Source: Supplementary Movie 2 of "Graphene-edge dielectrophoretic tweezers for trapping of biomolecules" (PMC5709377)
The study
The authors build a chip with patterned single-layer graphene over buried palladium gate electrodes, separated by 8 nm of HfO2 insulator. They apply an alternating voltage between graphene and gate and test how the resulting non-uniform electric field acts on small particles and DNA in the liquid above (dielectrophoresis).

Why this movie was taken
It belongs to the tests of voltage frequency on DNA. No cells are present. The sample is 10 kbp DNA, 10 pM in 10 µM KCl, labelled with YOYO-1 (green: where DNA is). It is a single fluorescence view through a 50x objective; the chip has repeated, interdigitated electrode fingers crossed by graphene rectangles, but nothing in the frames labels which structure is which. The first frame is labelled 3 V, 1 MHz; the paper says the frequency is switched between 1 MHz and 100 kHz. Camera exposure for this DNA was 500 ms. Playback is 4x real time; no clock is printed and the frame interval is not given. Scale bar 10 µm.

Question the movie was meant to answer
Does the distribution of DNA over the chip depend on the frequency of the applied voltage, and if so, how?

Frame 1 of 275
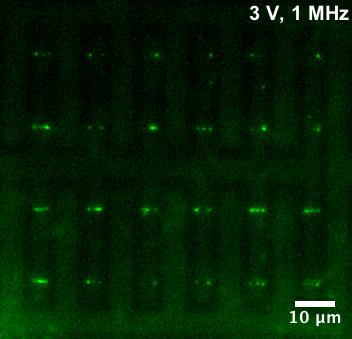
At 1 MHz the DNA is already gathered at discrete sites: YOYO-1 signal lies in short, collinear segments, up to about 4 µm long, repeated across the array, some continuous and others broken into two or three puncta. Trapping has therefore begun before this frame, most simply by positive dielectrophoresis, although one still image cannot exclude DNA stuck to the surface.

Each 10 kbp molecule is a flexible, negatively charged polymer, about 3.4 µm along its contour but normally a submicrometre coil kept moving by thermal motion. In other work, an alternating field shifts the counterions around DNA, inducing a dipole that is pulled toward the steepest field. Here that should be the atomically thin graphene edge over the gate, so the segments probably mark those edges, with paired rows about 18 µm apart as opposite sides of graphene rectangles. The puncta are probably single molecules or small clusters, and their uneven brightness suggests unequal loading.

The diffuse haze may include free DNA, but its darker bands could reflect chip optics rather than depletion.

Switching to 100 kHz will test whether this capture persists. Lower frequency can change counterion polarization, and can also drive electrode-charge fluid flow (AC electroosmosis) that competes with trapping.

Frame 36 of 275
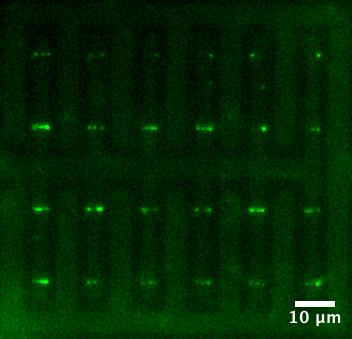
The DNA stays held at the same edge sites, but the trapped population is exchanging and growing: molecules seem to join, shift along and perhaps leave each edge, while the total edge-held YOYO-1 signal rises by about 20% over these frames. In the second row, the third site keeps a compact bright spot through about frame 24, then fills its roughly 4 µm segment by frame 30. Its neighbour fluctuates before ending brighter and more continuous, while the third site of the top row dims. Changing occupancy weakens the idea that all the DNA is stuck to the surface.

Two faint spots away from the edges in the upper half hardly move or change, so they may be adsorbed molecules; their constancy also shows that the edge gain is not a brightness change of the whole image. A third off-edge spot appears abruptly in the first column of the lower half at frame 17 and then fades, like a molecule landing and partly leaving.

Blurred patches that come and go in the haze are probably free DNA diffusing out of focus, the likely source of new captures. Puncta may stay apart because like-charged coils, or their parallel induced dipoles, repel.

The 1 MHz caption disappears, but no new frequency is shown and no general release follows, so this does not yet show a response to 100 kHz.

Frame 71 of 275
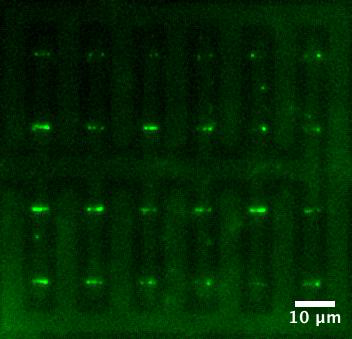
The edges go on capturing DNA faster than they lose it: the total edge-held signal rises by roughly another 20% between frames 36 and 71, although single edges gain and lose. Most of the gain is in the two rows facing the central band. In the lower half, the fifth site of the third row brightens late into a nearly continuous segment, and the second site of the bottom row fills in. The top row gains little; at its fourth site the bright punctum dims while a second one appears at the opposite end. Such unequal changes on one chip argue against a global change in field or focus. They fit stochastic arrival and escape at unequal local traps, with arrival still winning.

The off-edge spots now look less like simply adsorbed DNA. One in the upper half fades by frame 48 and returns at the same place by frame 51. The one in the first column of the lower half, faded by frame 41, is suddenly bright again at frame 42, and a fainter one appears in the fourth column from frame 58. Small graphene defects could expose local edges that reload, but intermittent sticking is also possible.

With no release or new label, a 100 kHz response is still not evident.

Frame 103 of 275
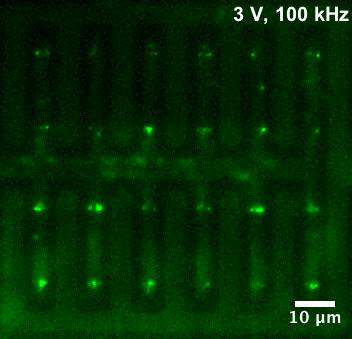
Switching to 100 kHz loosens the DNA's edge-bound arrangement and starts moving it along the electrode fingers. The array holds its 1 MHz pattern through frame 100. In frame 101, the first with the new caption, the second-row deposits already shrink and point toward the central band; by frame 103 most linear segments are compact or irregular spots, and the first site of the second row has lost most of its signal. In the paper's bead movie, on a chip of the same layout, the central band and the fingers joined to it are labelled as the gate electrode. YOYO-1 signal now spreads as diffuse streaks along these gate fingers, brightest just inward of the bottom row, and as blurred patches over the central gate strip.

This coordinated change, unlike the earlier site-by-site turnover, points to the field. At lower frequency, ions have longer each half-cycle to charge the electrode surfaces, so AC electroosmotic flow is probably dragging DNA along and above the chip, against dielectrophoretic trapping that still holds some of it. Other work reports a DNA trapping minimum in the upper kilohertz range, attributed to such flow carrying DNA above the electrodes (PMC4979641). Altered counterion polarization may also weaken or reshape the traps. The streaks could be moving molecules smeared over the 500 ms exposure.

The two off-edge spots stay put, which favours local adhesion or a defect trap.

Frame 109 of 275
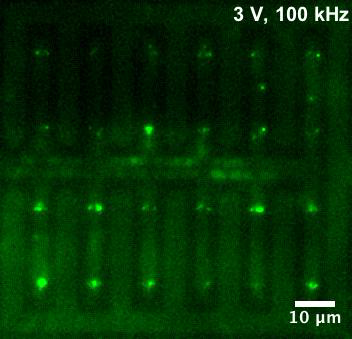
At 100 kHz the DNA is now split between a pool still held at the edges and a mobile pool collecting over the central gate strip between the two halves. Most edge spots persist. The first site of the bottom row becomes rounder and brighter, while the fifth fades into a diffuse patch. In the lower half, the haze that first brightened beside the bottom row spreads inward along and between the gate fingers, about 10 µm by frame 109, so DNA there is moving toward the centre.

Over the strip, blurred YOYO-1 patches form two parallel tracks, one just inside each long margin, and change from frame to frame. One settles between the second and third columns, beside the third, and another gathers into an elongated patch between the fourth and fifth by frame 109. They are broader than the edge spots, so this DNA probably floats above the focal plane. Flows from opposite sides may converge there and lift it, leaving near-stagnant lines. In other work, electroosmotic rolls along the edges of 960 nm electrodes were best defined near 100 kHz (PMC12412179), so such flow is plausible at this frequency. Faint streaks link the third and fourth sites of the second row to the band, though their direction is unresolved.

A new off-edge spot appears in the sixth column of the upper half at frame 105 and remains, as though a mobile molecule was caught by a local trap or stuck there.

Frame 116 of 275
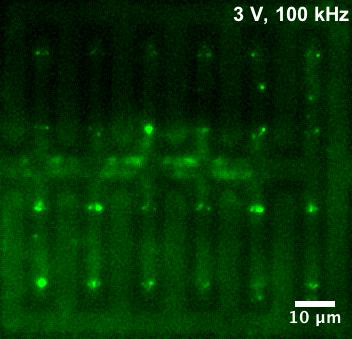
At 100 kHz the mobile DNA pool keeps growing over the central gate strip and becomes divided into compartments. By frame 116, YOYO-1 patches occupy both tracks in most of the stretches between neighbouring columns, with gaps in line with the columns, where the gate fingers join the strip. Faint streaks along the column lines come and go, joining edge sites to the band from both sides, and one bends from the third site of the second row into the adjacent patch. Fluid rolls set by the finger layout probably carry DNA along the columns and leave it in slower zones between them. In the lower half the DNA is travelling inward along the fingers; nearer the band the direction remains unresolved.

Most edge spots persist, and their loss is small: the signal gained over the band is already roughly ten times that lost from the edges since the switch. The pool must therefore be fed mainly by DNA drawn from the surrounding solution, with only a minor share released from the traps. A small spot appears just beyond the fifth bottom-row site by frame 113, close to the gate finger's tip, and remains, possibly a newly caught molecule.

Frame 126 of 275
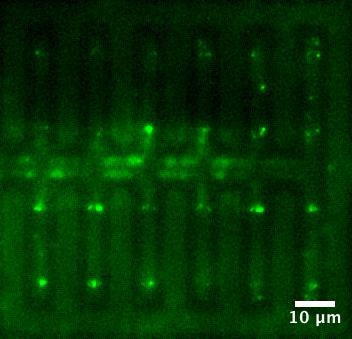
At 100 kHz the mobile DNA settles into a sustained pattern while the central pool goes on growing: its signal rises by about another quarter since frame 117, and fastest between the second and third columns. The two tracks and the gaps in line with the columns persist, but patches within them rearrange from frame to frame. DNA brightens the lower track between the first and second columns from frame 123, while the long patch between the fourth and fifth contracts toward the fourth. This fits molecules moving within flow-bounded compartments that are still being supplied, rather than sticking to the chip.

The third second-row site keeps its bent streak into the adjacent patch, and the fourth shows a similar but straighter one by frame 126. A stable path with changing contents supports steady AC electroosmotic rolls, though direction along these streaks remains unresolved.

DNA also collects just beyond the sixth top-row edge, facing away from the band, at the tip of its gate finger. The finger tip is another place where the metal edge bends and flow or field could hold molecules. The sixth-column off-edge spot fades, so its hold was not permanent, although bleaching is possible. The caption vanishes after frame 120 without any pattern reversal, so 100 kHz presumably continues.

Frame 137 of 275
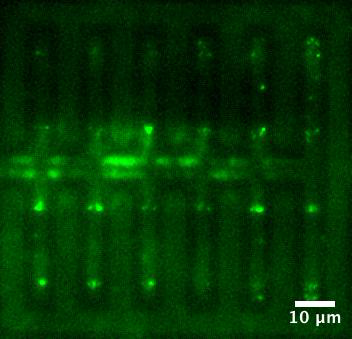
At 100 kHz the DNA pool keeps growing while its contents turn over within the same compartments. The signal over the central strip rises by roughly another fifth, and the stretch between the second and third columns takes a disproportionate share. There, DNA first concentrates in the upper track next to the third column, then fills nearly the whole stretch by frame 137. Between the third and fourth, by contrast, the lower track thins after frame 132 and the upper one, though still occupied, also dims. Opposite changes in neighbouring compartments argue against a global change in focus or field.

Bent streaks also reach the band from its other side: the first third-row site connects to the lower track around frame 131, and the fifth does so briefly at frame 130. Similar paths from both facing edges fit paired electroosmotic rolls meeting over the gate strip, probably carrying DNA in intermittent parcels; direction here is still unresolved.

At the array's outer ends, DNA gathers further beyond the sixth top-row edge, and a second cluster forms just beyond the sixth bottom-row edge. Both lie at gate-finger tips, so these sites are probably set by the electrode outline.

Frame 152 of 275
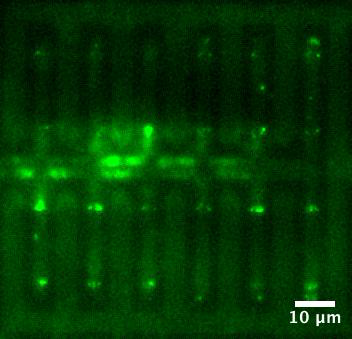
At 100 kHz the DNA keeps accumulating, and one compartment now shows most of a loop. Between the second and third columns, the third second-row edge keeps its bent streak into the densely filled upper track, while a fainter limb strengthens from frame 139 along the second column, curving between the track and the second-row level. The loop runs along two gate fingers and the central gate strip, around the rounded tip of the contact finger between them, where a blurred patch is probably DNA higher in the liquid. This fits a three-dimensional roll that recycles molecules past the edge, although DNA resting in slow zones along the gate outline could draw the same shape; no sense of rotation can be read. A hazy plume beyond that edge around frames 147–149 may be DNA briefly escaping.

Streams from one edge can also switch sides: DNA from the first third-row site favours the outer side of its column at frames 147–149, then occupies both sides by frame 152. Beyond the fifth column the band stays almost empty, so the pool is strongly lopsided along the chip.

The off-edge spot in the first column of the lower half brightens again from frame 139 at its old place, which favours a fixed local trap or sticky site that reloads. New spots appear at the finger tips beyond the fourth top-row edge by frame 145 and the fourth bottom-row edge by frame 150.

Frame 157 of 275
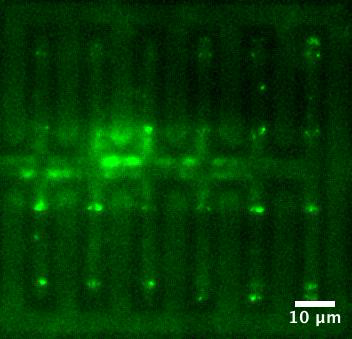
At 100 kHz the heavily loaded loop between the second and third columns gains DNA away from the central band, and some now escapes outward across the upper half. The blurred patch over the contact-finger tip between its limbs, level with the second-row edges, becomes brighter and more compact by frames 155–157; the upper track stays bright, and the lower track beneath only weakens slightly. A hazy plume recurs beyond the loop at frames 154–155, and diffuse YOYO-1 signal then spreads outward through the upper half, about 12 µm in two to three frames. It is strongest beside the loop and the first columns, so DNA leaking from the central pool is its likely source, though DNA carried in from higher liquid could add to it.

Fainter blurred patches lie over the other contact-finger tips, level with both facing edge rows. Their regular spacing suggests that the roll is a repeating unit set by the electrodes, made conspicuous here by a heavier DNA load; they are probably out-of-focus molecules, though chip optics may contribute. Streaks also link the second and fourth third-row sites toward the band, but rotation sense remains unresolved.

The cluster at the finger tip beyond the fifth bottom-row edge brightens sharply between frames 153 and 156 and then holds, like capture at a local trap.

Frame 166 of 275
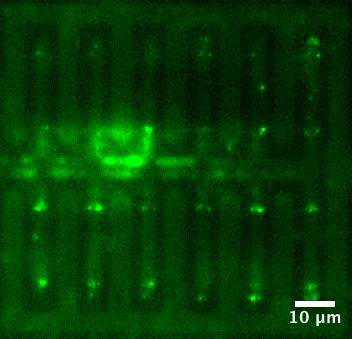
At 100 kHz the loop between the second and third columns approaches its heaviest load and DNA outlines most of its circuit. The limb along the second column strengthens and curves into the upper track, the third-column limb brightens by frames 163–166, and the central patch persists, so the molecules outline a nearly closed loop. The lower track beneath fluctuates by about a tenth without lasting gain or loss. Rotation sense is still unresolved. The haze that escaped outward reaches the far ends of the upper half by about frame 159 and stays, while the pool as a whole stops growing.

Neighbouring compartments trade their contents too: DNA between the first and second columns leaves its compact lower-track cluster by frame 165, while the upper track between the third and fourth fills into a continuous segment by frame 166. The first second-row site sends a stronger streak toward the band.

Intermittent streaks also appear on the inward side of several bottom-row edges, notably the third at frame 163 and the second at 165. Brightness along these lower gate fingers changes first near the bottom row and later nearer the third row, so the streaks carry DNA inward, not out. Small clusters that appear beyond the second and third bottom-row edges at frame 159 therefore are probably caught at the finger tips from DNA arriving there; such clusters now occupy most of the bottom row.

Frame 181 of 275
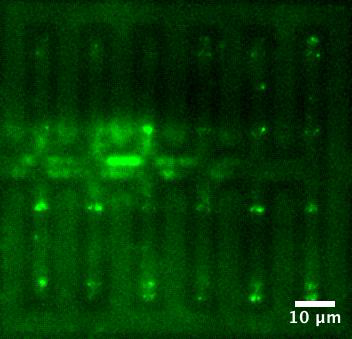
At 100 kHz the DNA circulation persists, but the pool has begun to shrink. The signal over the central strip is down by almost a fifth since about frame 157, and the heavily loaded loop loses DNA after about frame 172. Both of its limbs and its central patch dim by about a fifth to a quarter, while the upper track stays dense and the third second-row edge spot holds, so the loss is from the moving pool. Off-edge spots keep their brightness, which argues against bleaching or defocus as the whole cause; supply from solution probably no longer matches escape.

Between the third and fourth columns, the continuous upper-track segment breaks up. A compact patch appears beside the third column at frames 175–176, already reaching toward the lower track, and lies mainly in that track by frames 178–181. This suggests a parcel of DNA crossing the gate strip, although separate fading and refilling could look similar. The tracks therefore seem to be slow zones with leaky boundaries rather than sealed compartments.

In the lower half, diffuse streaks run along the second and third gate fingers inward of the bottom row around frames 171–176, again travelling inward. The cluster at the finger tip beyond the third bottom-row edge strengthens over the same period, so DNA reaching that end is probably divided between capture at the tip and transport inward. Rotation sense in the loop remains unresolved.

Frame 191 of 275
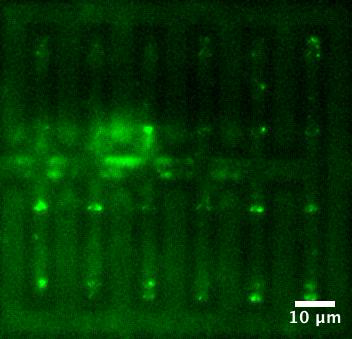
At 100 kHz the DNA stays in the same set of compartments, but the pool keeps draining and each molecule's place within it appears short-lived. Signal over the central strip falls by roughly a further fifth. The loss is lopsided: the tracks between the fourth and fifth columns are nearly empty, apart from brief patches, while the first two stretches hold most of their DNA. That suggests loss or failing supply on the side toward the sixth column rather than a uniform weakening of the flow.

The heavily loaded loop shows a nearly complete ring at frame 189, with its second-column limb, upper track and third-column limb joined by smooth curves. By frame 191 that track is dimmer, while the central patch is broader and hazier, so some DNA has probably been lifted or spread out of focus. Rotation sense remains unresolved.

Between the third and fourth columns, the lower-track patch nearly disappears at frame 183 as the upper track fills, then returns from frame 184. This fits repeated exchange across the strip or independent refilling better than one-way transfer. Between the fourth and fifth, a compact lower-track cluster at frames 183–184 disperses, and by 191 faint DNA spans both tracks.

Meanwhile most edge spots and finger-tip clusters persist, so dielectrophoresis, or adhesion, probably still holds a minority pool against the flow.

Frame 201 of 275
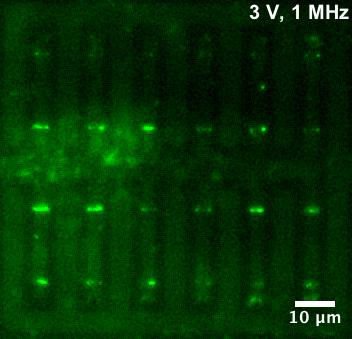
Returning to 1 MHz dismantles the flow-shaped DNA pattern and restores capture along the edges, so the redistribution is largely reversible. Until then the 100 kHz pattern continues through frame 200, still draining toward the sixth column. At frames 196–198 a parcel of DNA leaves the loop beside the third second-row edge and travels outward over that gate finger, ending about 9 µm beyond the edge before it disperses, so the loop leaks directly into the upper half.

In frame 201, the first with the new caption, both central tracks have broken into irregular haze, while the compact edge spots become flat, linear segments. The total edge-held signal jumps by about a third within that frame. The first second-row edge, nearly empty at 100 kHz, now carries a continuous segment about 4 µm long.

At 1 MHz the electrode surfaces probably have too little time to charge, so electroosmotic flow collapses. Molecules near an edge are then pulled in by dielectrophoresis, while those in the band lose their confinement and start to diffuse away. Recapture is most obvious beside the densest haze, which suggests the released DNA supplies it. Stronger trapping at 1 MHz could also contribute.

Most finger-tip clusters dim at once, making adhesion less likely for them; the one beyond the fifth bottom-row edge lingers. Two off-edge spots stay put at both frequencies.

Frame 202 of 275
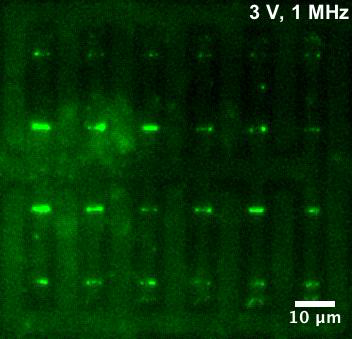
Back at 1 MHz, the DNA moves quickly from the collapsing central pool to the edges, with recapture now spread across the array. The compact clusters left in the band at frame 201 have dispersed by frame 202, leaving weaker haze. Meanwhile the first and third second-row segments thicken and brighten, and the fourth third-row edge fills from faint puncta into a segment.

The second second-row edge gains mostly on its side facing the remaining haze, supporting local supply from released DNA. But puncta also strengthen along the top and bottom rows, far from the band, so outer clusters or free DNA overhead probably contribute as well.

Losing whole clusters in one frame seems fast for diffusion of 10 kbp coils alone, so dying flow or dielectrophoretic pull may help; the unknown frame interval prevents a firm test. Blurred patches beyond the facing edge rows, between columns, suggest that some DNA escapes outward uncaptured. The cluster beyond the fifth bottom-row edge still lingers.

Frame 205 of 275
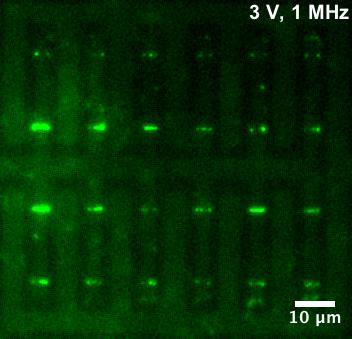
Back at 1 MHz, the DNA is finishing its return to the edges while the unrecaptured remainder disperses, so the fast phase of recapture appears largely over. The edges together hold about a fifth more signal than before the 100 kHz period, so they captured more DNA than they had lost. The haze between the second and third columns, level with the second row, fades steadily to about a third of its frame 202 level by frame 205. Around the first two columns the haze instead spreads outward from the band into the upper half, brightening there as the band dims.

The edges gain little more overall. The first second-row and third-row segments broaden slightly, and the sixth second-row edge brightens, but the second and third third-row edges weaken. Even the second second-row edge, right beside the vanishing haze, peaks around frame 203 and then stops gaining. Dielectrophoretic force falls steeply with distance from an edge, so DNA higher in the liquid is probably beyond its reach and simply dilutes into solution; weak residual flow could help. Nearby supply therefore does not guarantee capture.

The cluster at the finger tip beyond the fifth bottom-row edge still persists, suggesting adhesion or a weak local trap.

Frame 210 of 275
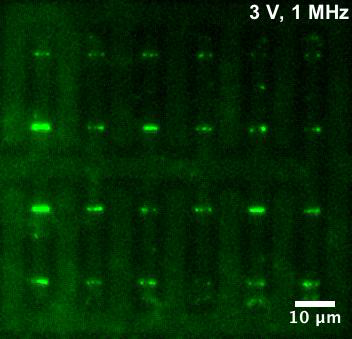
Back at 1 MHz, the DNA has passed from bulk recapture to slow exchange at individual edges, while the unrecaptured haze keeps thinning into solution. The second second-row edge, which had filled beside the collapsing pool, loses most of its DNA by frame 207 and stays as a short row of faint puncta. Its neighbours on either side remain bright, so a global loss of field or focus is unlikely. Its late load was probably held loosely, perhaps by a weaker local trap or in DNA stacked away from the steepest field, and escaped once nearby supply fell; capture there was not final.

Elsewhere the changes are small and opposite: the third bottom-row edge gains a second punctum as the fourth fades. DNA at the first top-row edge becomes a more even line of puncta, as if molecules can shift along an edge and space out.

The clusters beyond the fifth bottom-row and sixth top-row edges persist, so outer DNA is released less completely than the central pool.

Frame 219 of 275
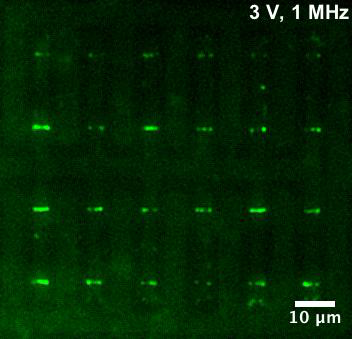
At 1 MHz the most heavily loaded edges are shedding excess DNA, leaving a core held closer to the edge, and the total edge-held signal falls by about a quarter. The first second-row and third-row segments thin and dim progressively, mostly by about frame 216, to roughly half their width across the edge, but stay almost continuous. Molecules in the outer part of a crowded deposit feel a weaker gradient and repulsion from their neighbours, so they probably escape first. Bleaching or loss of overlying haze may contribute, since saturated signal can look wider than the deposit really is.

Exchange continues elsewhere: the second second-row edge thins to two main puncta by frame 219, and the second top-row edge stays weak, while the second bottom-row edge gains DNA. That gain argues against uniform bleaching or field loss.

The haze keeps thinning, while its stripes remain. They match the outlines of the metal fingers in the labelled bead movie, so they probably come from free DNA viewed over metal and gaps, rather than from local depletion. The cluster beyond the third bottom-row edge is down to a faint remnant; the one beyond the fifth remains clearer.

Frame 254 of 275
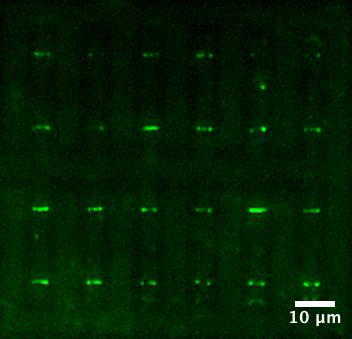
At 1 MHz the edge-held DNA stays near a dynamic steady state, with crowded deposits still relaxing while sparse edges exchange molecules; the total edge signal falls only about 5%. The first second-row segment thins further, to less than half its frame 219 signal, and the second second-row edge falls to mainly one punctum, yet the third stays full and the fifth third-row edge remains bright and continuous, so trapping has not failed globally. The fourth bottom-row edge gains DNA in one of its two puncta by frame 248.

Within edges, DNA also evens out: the fifth and sixth bottom-row deposits, both lopsided at frame 219, become pairs of similarly bright puncta near the segment ends, the sixth by frame 237. The ends lie where the graphene edge crosses the margins of the gate finger; the polystyrene beads in the paper's other movie also collect as pairs there at 1 MHz. A stronger field at these crossings is therefore the simplest reason for the pairing, with repulsion between molecules as a possible helper; sliding and new capture cannot be separated.

The cluster beyond the fifth bottom-row edge fades gradually, so adhesion fits less well than a weak, leaky trap at the gate-finger tip, although bleaching could contribute. The surrounding haze thins a little more, consistent with free DNA continuing to disperse.

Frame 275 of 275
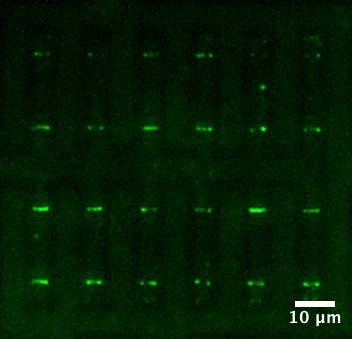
At 1 MHz the DNA ends the movie in slow, site-by-site exchange, with the edge-held pattern otherwise almost unchanged. The second second-row edge, down to mainly one punctum, shows two clear puncta by frame 275, probably from recapture of a free molecule. That gain shows that the edge can still trap DNA, although a position fluctuation within a loose deposit could look similar. The cluster beyond the fifth bottom-row edge fades further, and the haze thins a little, consistent with weakly held and free DNA dispersing, with bleaching possible.

Across the movie, the distribution depends on frequency and is largely reversible. At 1 MHz DNA collects along the edges, probably by dielectrophoresis; at 100 kHz a much larger mobile pool, drawn mainly from solution, forms over the gate electrode, probably by AC electroosmosis. Return to 1 MHz restores the edges, at first with more DNA than before the switch, then relaxing to somewhat less, and not every molecule returns to its former site. At 100 kHz DNA travelled inward along the lower gate fingers, but rotation near the band could not be read, and the role of altered DNA polarization remains untested, because no flow tracer is included.

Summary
Each 10 kbp DNA molecule is a flexible, charged polymer whose counterion cloud an alternating field can polarize. At 1 MHz (frames 1–100) DNA sits in rows of short segments, probably held by dielectrophoresis where graphene edges cross the gate fingers. Molecules come and go singly, but the total edge-held signal grows by about half. The 100 kHz caption starts at frame 101, and segments shrink to spots within a few frames. In the lower half DNA travels inward along the gate fingers (from frame 102), and a mobile pool builds up in two tracks over the central gate strip. Its gain is roughly ten times the edge loss by frame 116, so it is drawn mainly from solution. It grows until about frame 157, and a loop between the second and third columns until about frame 170; haze also spreads outward through the upper half at frames 154–159. The pool then drains until frame 200, first toward the sixth column. AC electroosmotic flow, driven by charge at the electrode surfaces, probably carries it. The 1 MHz caption returns at frame 201. The central clusters disperse by frame 202 and the edges refill beyond their earlier load, peaking near frame 203, shed the excess mainly at frames 211–219, then exchange slowly to frame 275. No clock is shown, so real durations are unknown.

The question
Yes: DNA distribution depends on frequency. At 1 MHz DNA lies mainly in edge segments (frames 1–100 and 201–275). At 100 kHz part stays in edge spots, while much more collects in central tracks, a loop and clusters at gate-finger tips (frames 101–200; clearest at 116 and 166). Frames 201–202 show that the change is largely reversible, although individual edges do not regain identical loads.

The movie answers this clearly for these two frequencies at 3 V, but only partly explains it. It shows one switching cycle, with no voltage-off control or flow tracer, so electroosmotic flow and changed DNA polarization cannot be separated. Motion is inward along the lower fingers; the sense of rotation nearer the band is unresolved.

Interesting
1. After 100 kHz the edges briefly hold about a quarter more DNA than just before it, then fall about 15% below that earlier level. Flow that gathers DNA from solution may prime the traps, which then shed what they cannot hold. I am confident of the overshoot in this one cycle. Compare repeated cycles with an equally long 1 MHz control.

2. DNA along an edge forms either continuous segments or two to three separated puncta, often one near each end. The ends lie at the margins of the gate finger, where beads in the paper's other movie also pair up, so the field is probably strongest there; repulsion between molecules may help. I am confident of the pattern, moderately so of the cause. Vary finger width, DNA length and salt, and count molecules by calibrated intensity.

3. One loop, around a single contact-finger tip, becomes much more heavily loaded than its neighbours, though the electrodes repeat. Local flow or uneven supply could cause this; it may be a circulating roll or DNA resting along the gate outline. I am confident of the imbalance but unsure of its source. Track tracer beads in three dimensions and see whether the same site wins in repeated runs.

